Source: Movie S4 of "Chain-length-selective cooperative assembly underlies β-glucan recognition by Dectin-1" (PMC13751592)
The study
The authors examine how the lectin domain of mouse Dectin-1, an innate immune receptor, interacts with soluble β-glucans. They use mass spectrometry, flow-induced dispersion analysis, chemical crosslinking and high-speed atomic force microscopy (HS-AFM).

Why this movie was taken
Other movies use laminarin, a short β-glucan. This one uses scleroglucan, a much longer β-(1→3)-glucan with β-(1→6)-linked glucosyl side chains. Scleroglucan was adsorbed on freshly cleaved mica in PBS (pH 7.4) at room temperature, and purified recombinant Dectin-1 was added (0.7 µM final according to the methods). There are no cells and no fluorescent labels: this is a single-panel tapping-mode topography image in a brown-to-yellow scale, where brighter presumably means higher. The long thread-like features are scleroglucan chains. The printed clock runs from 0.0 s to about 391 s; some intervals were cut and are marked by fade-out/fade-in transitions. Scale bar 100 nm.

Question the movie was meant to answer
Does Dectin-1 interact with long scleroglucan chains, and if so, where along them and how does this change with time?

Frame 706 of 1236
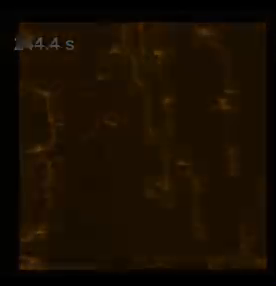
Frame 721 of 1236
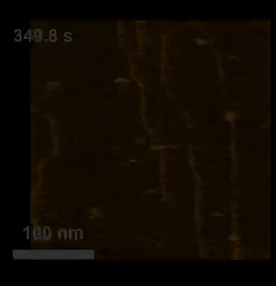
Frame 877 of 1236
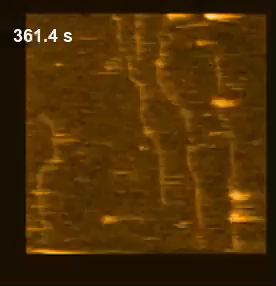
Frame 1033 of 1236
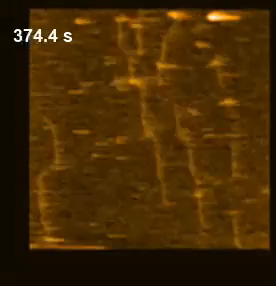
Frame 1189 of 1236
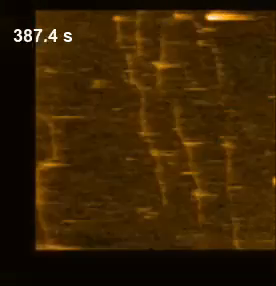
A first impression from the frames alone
Long-chain hot spots coincide with contacts from a neighbouring strand. Frames: raised lines run from the long chain toward or onto the right-hand strand at the same bends where bumps recur. They appear at the lower bend at 349.8 s and 382.4 s, and at the upper bend at 376.4 s, where the right upper strand's end meets the raised site. A streak also spanned the upper-bend gap at 181.0 s. Inference: either Dectin-1 bridges two glucan chains there, which would be a route to clustering by soluble glucan, or the favoured stretch is partly a strand-strand contact rather than a receptor site. The notes treat the bumps and the strand contacts separately.

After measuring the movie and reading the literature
Lines between sugar chains mostly resemble scanning streaks
Bumps do recur at two bends of a long sugar chain late in the movie, but the lines seeming to join it to its neighbour mostly look like the one-sided trails the scanning tip leaves behind bumps, although brief real contacts in single scans cannot be excluded.

Tests that would decide the cause (rotated scan, retrace images, raw heights, glucan alone in this field) cannot be run here. What follows is one chain pair in one movie.

Bumps do recur at bends. In 166 late scans they occur in 31% at the upper bend and 61% at the lower, against 1-4% on straight stretches and 8-14% near the loose end. The named lines also exist.

Some results favour a link. Lines of 24 px or more occur in 40 of 166 scans at the lower bend, more than at any of five control places (10-30 of 166), though these counts are not matched for bump height. At 382.4 s a flat line four rows thick is long enough to reach the neighbour. The tallest upper-bend bumps exceed the control 95th percentile in 17% of 24 scans. My per-scan tail test is weak: it finds an injected half-height bridge in only 52 of 506 site-scans.

Most results favour scan trails. Tall bumps have a short left edge (4-7 px) and longer right tail (8-18 px), with or without a neighbour. Across four main-chain sites 16 of 506 site-scans exceed the control 95th percentile, about chance. Matched by height, mid and tall lower-bend bumps have the control level at +12 px (2.4 vs 2.7; 6.9 vs 6.9), and 9 of 12 comparisons differ by 20% or less. In height-matched rows, long runs at the lower bend do not exceed those of the far strand. Parachuting tails of this kind are described for HS-AFM (PMC7496922).

The neighbour does not clearly drive the bumps. Position and height are not significantly related (p 0.08-0.31), although the sign is in the claim's direction. A bump sat near the upper bend in 64% of 45 scans at 82-95 s, before a right-hand strand was visible, while both bends were bare in 39 scans at 174-184 s with one close. Rising receptor coverage confounds this comparison, and a second strand at the top was always present.

Movie S5 holds one approach event. Bumps last longer with a chain near, but others occur with it away, and p is 0.10 and 0.35.

The paper reports clustering along single chains; no bridging claim was found in what I read. Fig. 9 could not be displayed.

Conclusion: receptor bumps at the bends are seen; a receptor bridge or strand contact as their cause is not supported. Most lines are probably (about 75%) scan trails or tip-driven sweeps. Brief real contacts in single scans remain possible.

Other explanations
(a) Dectin-1 bridges two chains (~7%). For: lower-bend line excess (40/166), the flat 382.4 s line, S5 hint. Against: no mean tail excess when peak-matched at the lower bend for mid and tall bumps, no significant co-variation with neighbour position, gap 25-50 nm versus a 5.4 nm monomer or 9.8 nm 3:3 complex.
(b) Brief strand-strand contact: the neighbour's loose middle part flips across for single scans (~15%). For: that part is mobile, and explains 382.4 s well. Against as the cause of hot spots: bumps near the bends before any right-hand strand was visible. A second strand at the top of the image was present throughout, so the upper bend was never isolated.
(c) Display artefact or drift as the cause of the bumps (~3%). Against: bumps hold fixed chain positions for tens of scans after alignment.
(d) Bends intrinsically tall. Against: 0-4% in 0-16 s (n=54).

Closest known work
Nearest opened: PMC7496922, HS-AFM of streptavidin on DNA origami, which says tails along the fast-scan direction are indicative of parachuting and that the tip disrupts binding. Same: one-sided tails behind bound proteins. Differs: other molecules, tails noted at setpoint ratio 0.9. PMC13751592 (source, opened): same movie, clustering on single chains, no bridging claim found. PMC7915573 (opened): review; cooperative Dectin-1 oligomers on laminarin; renatured lentinan has branched triple helices in AFM; no bridge between long chains seen. PMC10077026 (opened): HS-AFM bandwidth review, background. PMC9579337 (not opened, abstract): TSG-6 crosslinks hyaluronan, an analogue. Left as new: nothing established; the bend preference is one chain.

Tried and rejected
Filled-gap rows: 1212 in the gap vs 193 mirrored left and 523 right of the right strand: not used as proof, since tails point right and the neighbour edge fills a short gap. Peak-unaware run length at the upper bend (57% vs 20-49% for peaks 12-18) overlaps the neighbour edge. First epoch alignment hit its search bound, replaced by a check. First S5 proximity test (rho -0.57) counted the bump's own flank as neighbour, replaced in a check. In a check the profiles for 349.8 s and 382.4 s took the brightest row, not necessarily the line's row, so they are not used; a check measured the rows directly. Withdrawn from my first version: that the tail test readily detects bridges, that tails agree within about 10%, and ~90% confidence. Limits: autoscaled compressed video, 412 of 1236 frames kept, control profiles come from five sites and are not independent.

